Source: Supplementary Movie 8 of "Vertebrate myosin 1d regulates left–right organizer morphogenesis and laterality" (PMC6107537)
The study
The authors make zebrafish lacking the unconventional myosin Myo1d, both maternal and zygotic (myo1d MZ), and study Kupffer's vesicle (KV), the fluid-filled, ciliated left-right organizer of the embryo, and how its lumen forms.

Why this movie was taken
It is the mutant half of a pair with Supplementary Movie 7 (same transgene without the mutation). It shows KV epithelial cells of a live myo1d MZ;Tg(dusp6:GFP-MA) embryo, at about the 2-3 somite stage, by 4D (z-stack time-lapse) STED super-resolution imaging, deconvolved. Green is membrane-anchored GFP, which labels KV cell membranes and shows vacuole-like structures inside the cells. Red is probably mCherry: the matching figure legend says H2B-mCherry mRNA (nuclei) was injected, but red also lies along membranes here, so its identity is unsure. Single panel; L marks the lumen. Scale bar 5 µm. The printed clock runs 0:00 to 2:26 (about 1 s per frame), but the methods give stacks every 8 s for 10 min, so true timing is uncertain.

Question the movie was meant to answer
How do vacuoles in KV epithelial cells look and behave over time when Myo1d is absent?

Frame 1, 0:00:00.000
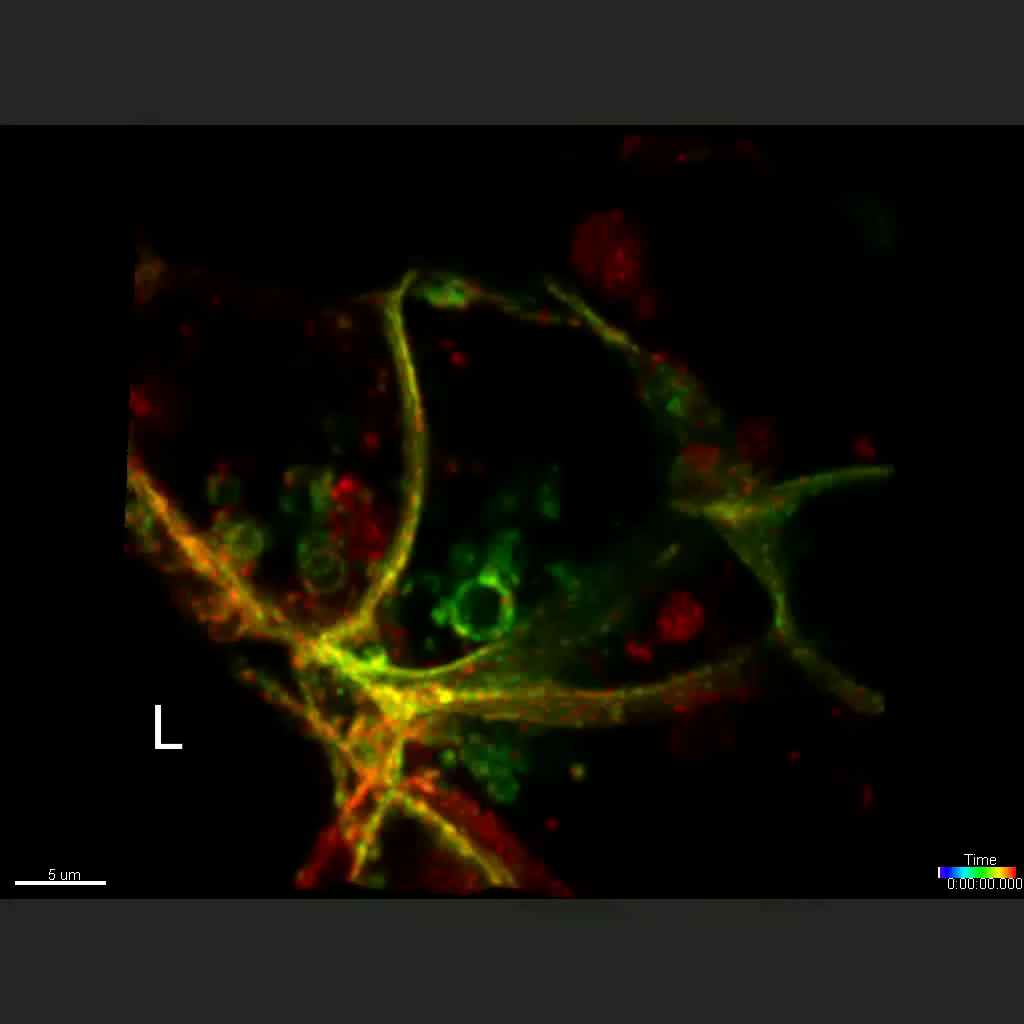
Kupffer's vesicle is a closed epithelium around a fluid-filled lumen, and its motile cilia drive the flow that sets the embryo's left-right axis. From other work, dorsal forerunner cells build it by polarising their apical faces inward, and chloride secretion through CFTR draws in water to expand the lumen. Vacuoles inside these cells may add fluid and membrane if they reach and fuse with the apical surface. Myo1d, a single-headed motor that links membranes to actin, could help move or tether them. The movie tests how vacuoles behave without it.

Here the mutant cells still form a coherent epithelium: membrane GFP outlines continuous lateral borders that converge beside the lumen, so loss of Myo1d has not abolished cell contacts. Vacuoles are present too. One cell holds a vacuole about 3.5 µm wide, its GFP-lined membrane enclosing a dark, probably fluid-filled interior, with smaller vesicles touching it that may be fusing, budding or merely docked. The neighbouring cell has several rings of roughly 2 µm near its lumenal side, and a cell across the junction holds a cluster of small ones. Vacuole formation therefore does not require Myo1d; whether they move or fuse cannot be judged from one time point.

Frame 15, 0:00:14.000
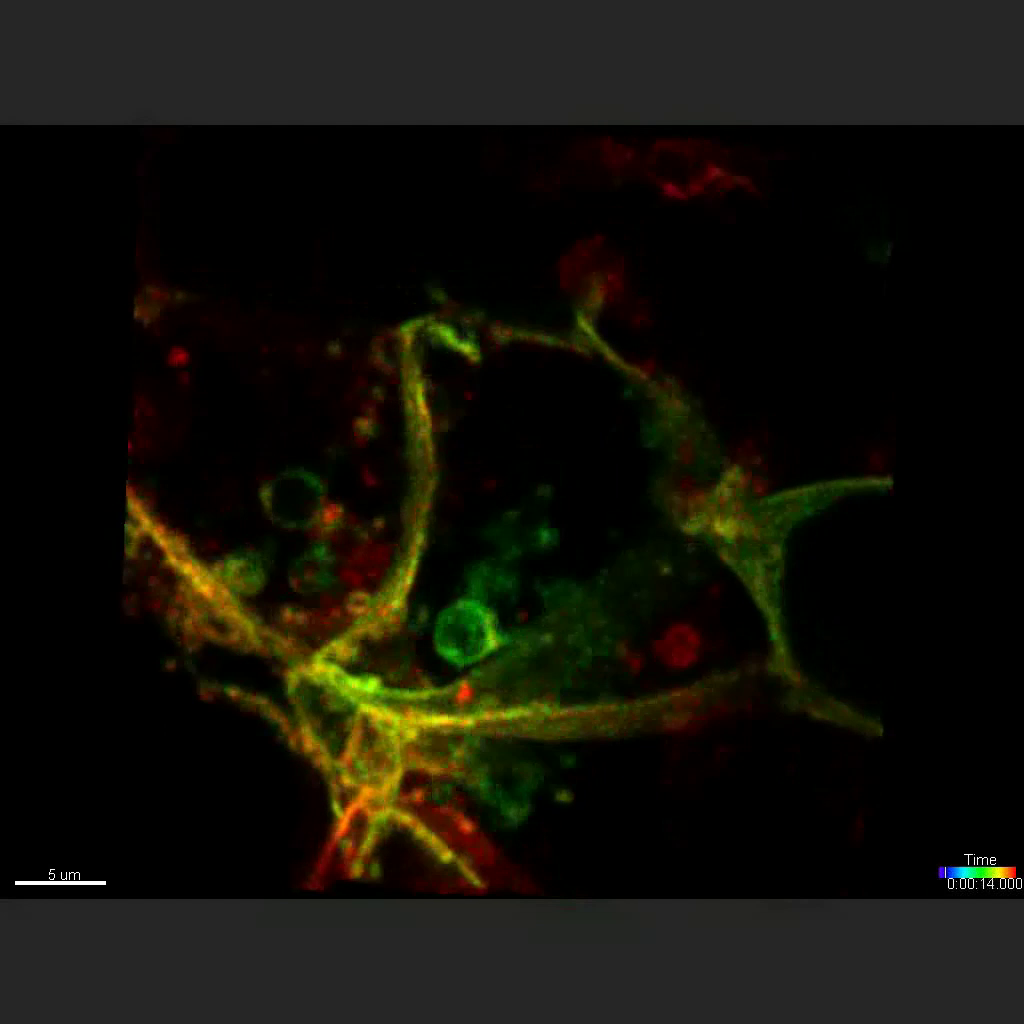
The mutant cells remodel their vacuoles over this interval but deliver none visibly to the lumen. The large vacuole keeps its diameter of about 3.5 µm and shifts by roughly the same amount as the nearby apical junction, so the cell or tissue probably carries it along rather than a motor transporting it. The small vesicles around it become less distinct and its rim thickens on one side, which could mean docking or fusion; the haze inside probably comes from imaging nearer its cap.

In the neighbouring cell, an incomplete profile of about 2 µm resolves into a ring of about 3.5 µm with a smaller vesicle against its side early on. Meanwhile a small vacuole nearby disappears. Vacuole-to-vacuole fusion or fluid uptake could explain this, but so could drift in depth, since the cell borders shift too. Without Myo1d, then, vacuoles are not frozen, yet the larger ones show no clear directed run toward the apical membrane. The interval may be nearer two minutes than 14 s, so speeds stay uncertain.

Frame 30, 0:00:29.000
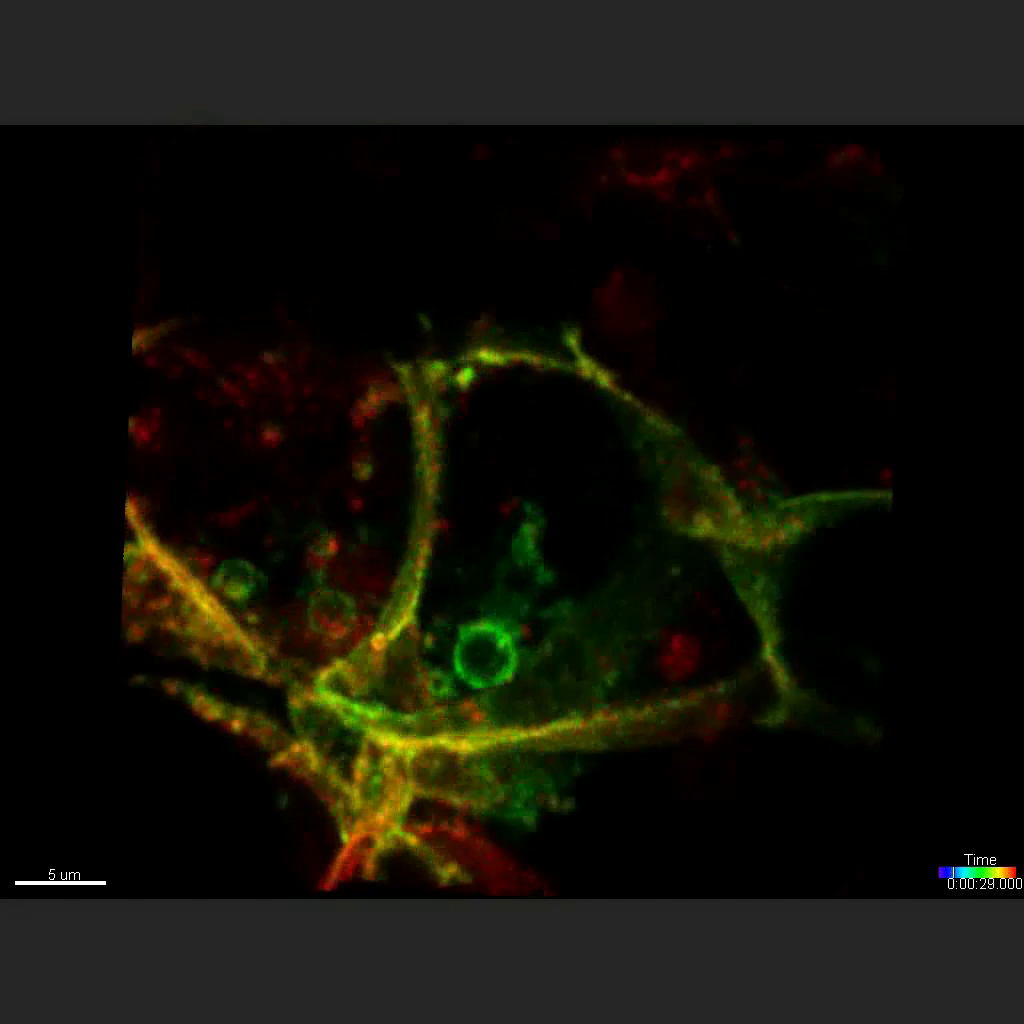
The mutant cells keep their largest vacuole as a stable compartment while smaller vesicles rearrange around it. It remains about 3.5 µm wide and mostly follows the shifting cell borders, so there is still no clear motor-driven run toward the lumen. Its interior turns dark and its rim sharp, which supports the earlier reading that the haze was its cap and fits a fluid-filled vacuole now cut nearer its middle. A vesicle of about 1 µm becomes distinct between it and the apical junction; it may have budded off, or arrived from another depth.

In the neighbouring cell, the 3.5 µm vacuole fades over the first half of the interval and is gone, without shrinking or visibly joining a membrane. Drift out of the imaged depth is the likeliest explanation, though collapse is possible; its earlier apparent growth may likewise have been a depth effect. Two vacuoles of 2–3 µm persist nearby, one enclosing a bright spot, perhaps an internal vesicle. No vacuole visibly opens into the lumen.

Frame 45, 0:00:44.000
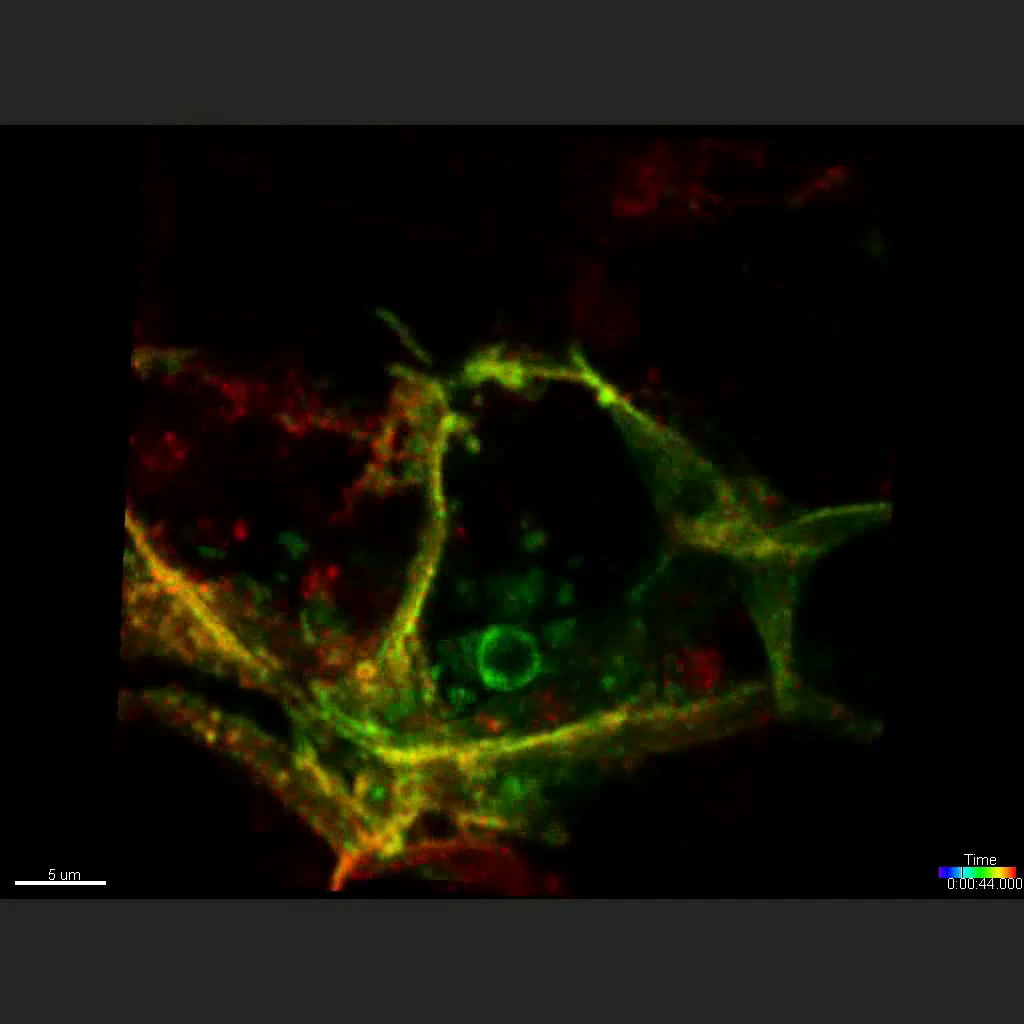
The mutant cells now show vacuole movement that tissue drift alone does not explain well. The largest vacuole keeps its diameter of about 3.5 µm and moves about 1.3 µm while the lateral border beside it barely shifts, so the gap between them widens by about 1 µm. It also gets no closer to the nearest junction, so it is not making a delivery run there. Cytoplasmic flow, another motor or a change in imaged depth could explain the shift. Small vesicles still crowd its rim, but none visibly merges with it.

Deeper in the same cell, an elongated GFP-lined structure gives way to separate puncta, perhaps a tubular endosome fragmenting. In the neighbouring cell, both vacuoles lose their rings and leave irregular patches, consistent with collapse or drift out of depth.

Away from the junction, the cell's membrane becomes ruffled, and a thin strand about 4 µm long appears just outside it. The strand stands apart from the border, so it could be a protrusion or the edge of an overlying cell. Meanwhile a punctate membrane sheet spreads over the lumen, whose dark profile falls from about 90 to 75 µm². This is probably the lumen's edge tilting into the imaged depth rather than real shrinkage, and it leaves less open lumen in view.

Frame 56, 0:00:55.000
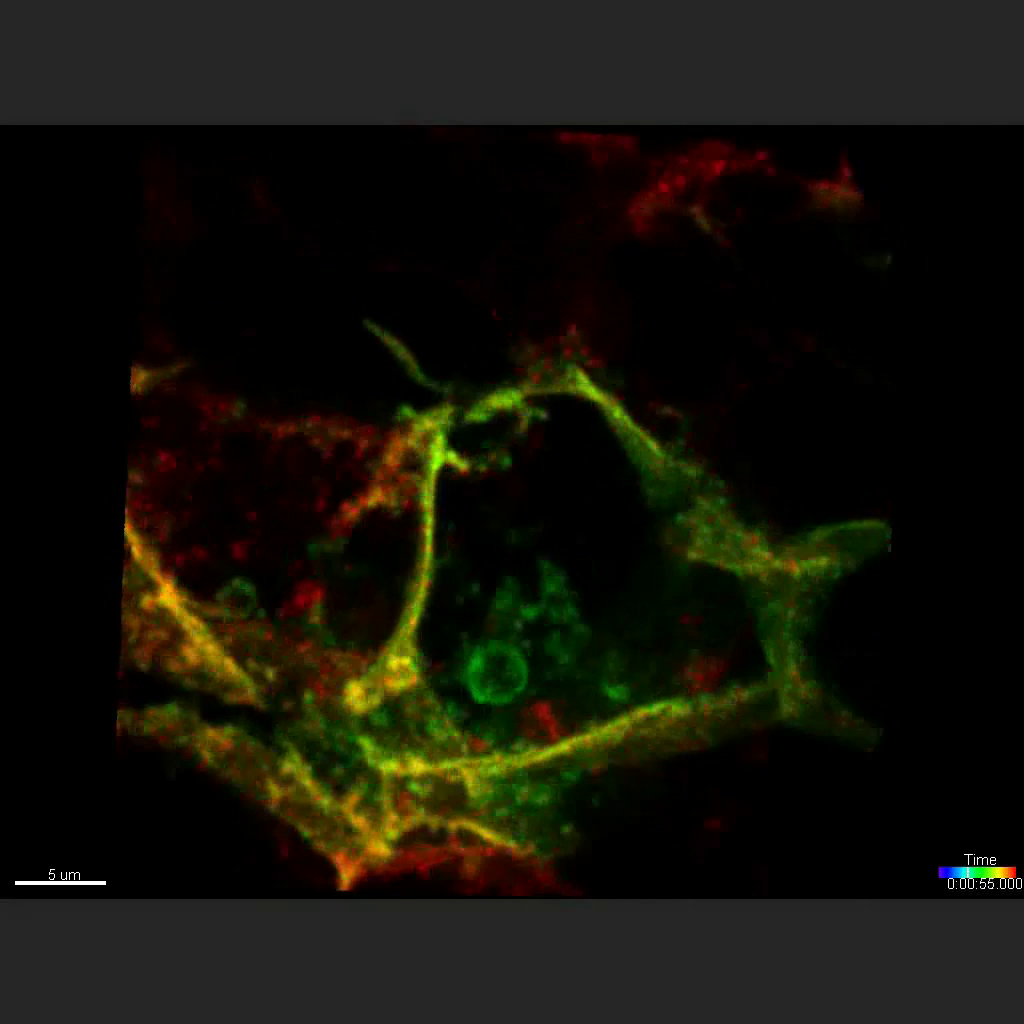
The mutant cell still carries its largest vacuole as a stable, undelivered compartment. Its diameter stays near 3.5 µm, and its roughly 1 µm shift matches that of the surrounding borders, so the independent movement noted earlier does not continue as a directed run. The smaller organelles are more dynamic: scattered GFP-positive puncta beside the vacuole gather into a branched cluster, perhaps endosomes tethering or fusing into tubules, though a depth change could also bring such a network into view.

In the neighbouring cell, a ring of about 2 µm gradually sharpens near the border, either a newly enlarging vacuole or one drifting into the imaged depth. At the foot of the shared lateral border, one small bright-rimmed vesicle becomes two. They carry both labels, unlike the large vacuole, so they may be a separate membrane pool, possibly endocytic or docking. At the border's other end, the membrane sends short branches inward and the thin process appears longer, now nearly 6 µm. Nothing visibly fuses with the lumen.

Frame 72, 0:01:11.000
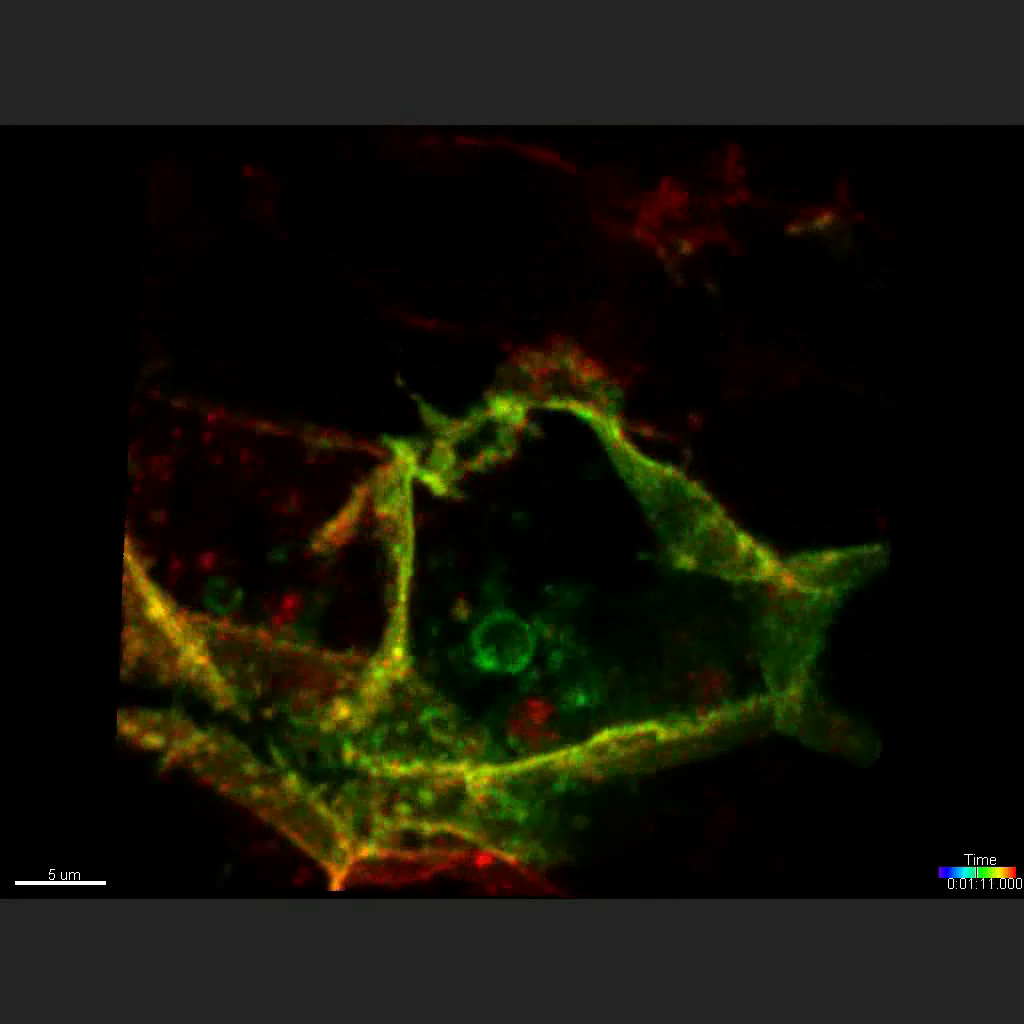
The mutant cell moves its largest vacuole again, but away from the apical junction rather than toward it. The vacuole keeps its size, about 3.5 µm, and drifts steadily by nearly 2 µm, so its gap to the nearest border grows by over 2 µm, while a compact body of the second label beside it barely moves. Tissue drift alone therefore does not explain the shift. Cytoplasmic flow, another motor, or cell reshaping could, since the opposite border sinks toward the vacuole.

The branched cluster breaks up into scattered puncta, so it was probably a transient association, or has left the imaged depth. In the neighbouring cell, the 2 µm ring sharpens and then fades without enlarging, and a vesicle of about 1 µm appears at the tip of a membrane fold and disappears. It could have fused there, but no opening is visible.

At the far border, the short branches link into a loop and the thin process shortens to about 3 µm, consistent with retraction or with a membrane edge tilting out of view.

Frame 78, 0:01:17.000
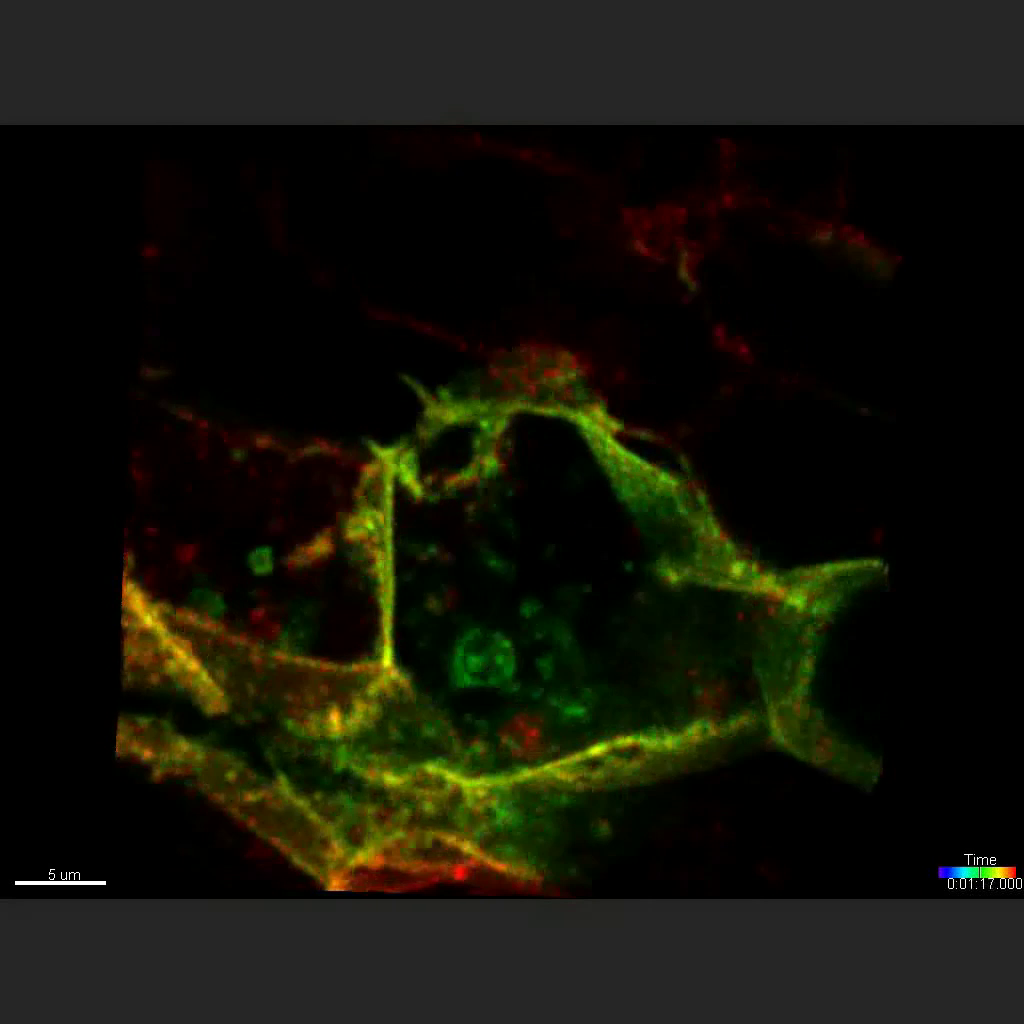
The mutant cell's largest vacuole ends its outward drift and starts back toward the lateral border. It moves about 1.3 µm, while the border and the compact second-label body shift about 0.8 µm the same way, so tissue drift explains over half of the motion and the rest slightly narrows the gap. Its diameter stays near 3.5 µm, but its rim becomes more angular and a membrane-GFP spot appears inside. This could be an internal vesicle or an indentation of its wall, though a cut nearer its cap would look similar.

At the far border, the membrane loop opens around a clear space nearly 3 µm wide, perhaps a fold or macropinocytic cup trapping fluid; it remains attached to the border.

In the neighbouring cell, the oblique fold thins and its tip separates as a fragment, through scission or a change in depth. A compact vesicle of just over 1 µm brightens nearby, while the 2 µm ring sharpens again and then blurs. That return favours movement through the imaged depth over collapse. No vacuole visibly reaches the lumen.

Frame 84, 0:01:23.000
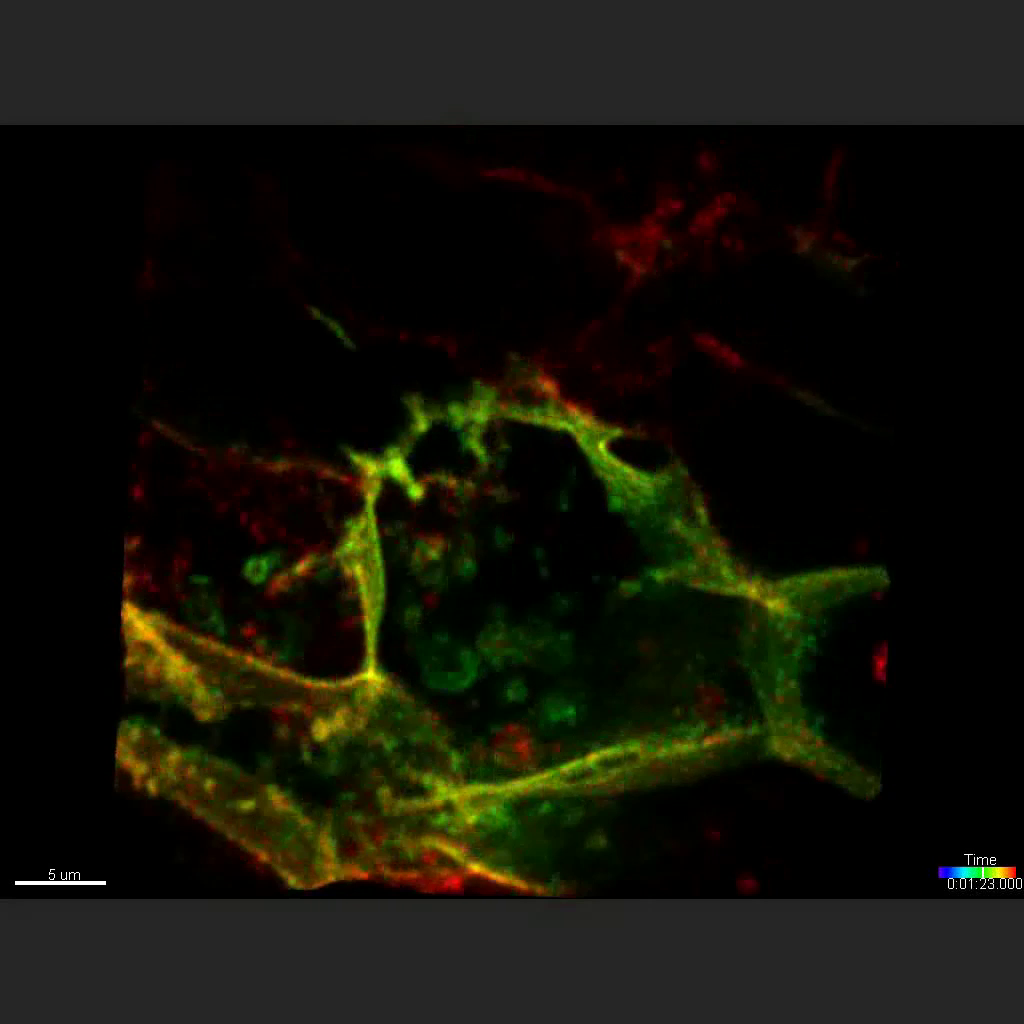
The mutant cell's largest vacuole moves back toward the lateral border, reversing its earlier outward drift. It shifts nearly 2 µm, while the border and the compact second-label body move only about half as far or less, so tissue drift explains part of it. This back-and-forth resembles jostling in the cytoplasm more than directed transport. Its diameter changes little, but its rim dims and looks open on one side and the internal spot disappears. Without any adjoining membrane to fuse with, a cut nearer its edge is likelier than rupture. A ring of just over 1 µm appears beside it, of unclear origin.

At the far border, the membrane loop breaks into short branches without releasing a vesicle, which weakens the macropinocytic-cup reading and favours transient folding. The lateral border bows and splits into two strands, perhaps the apposed membranes or a tilting sheet.

In the neighbouring cell, the 2 µm ring sharpens as the smaller vesicle dims, then they swap, which fits movement through depth. No vacuole visibly opens into the lumen.

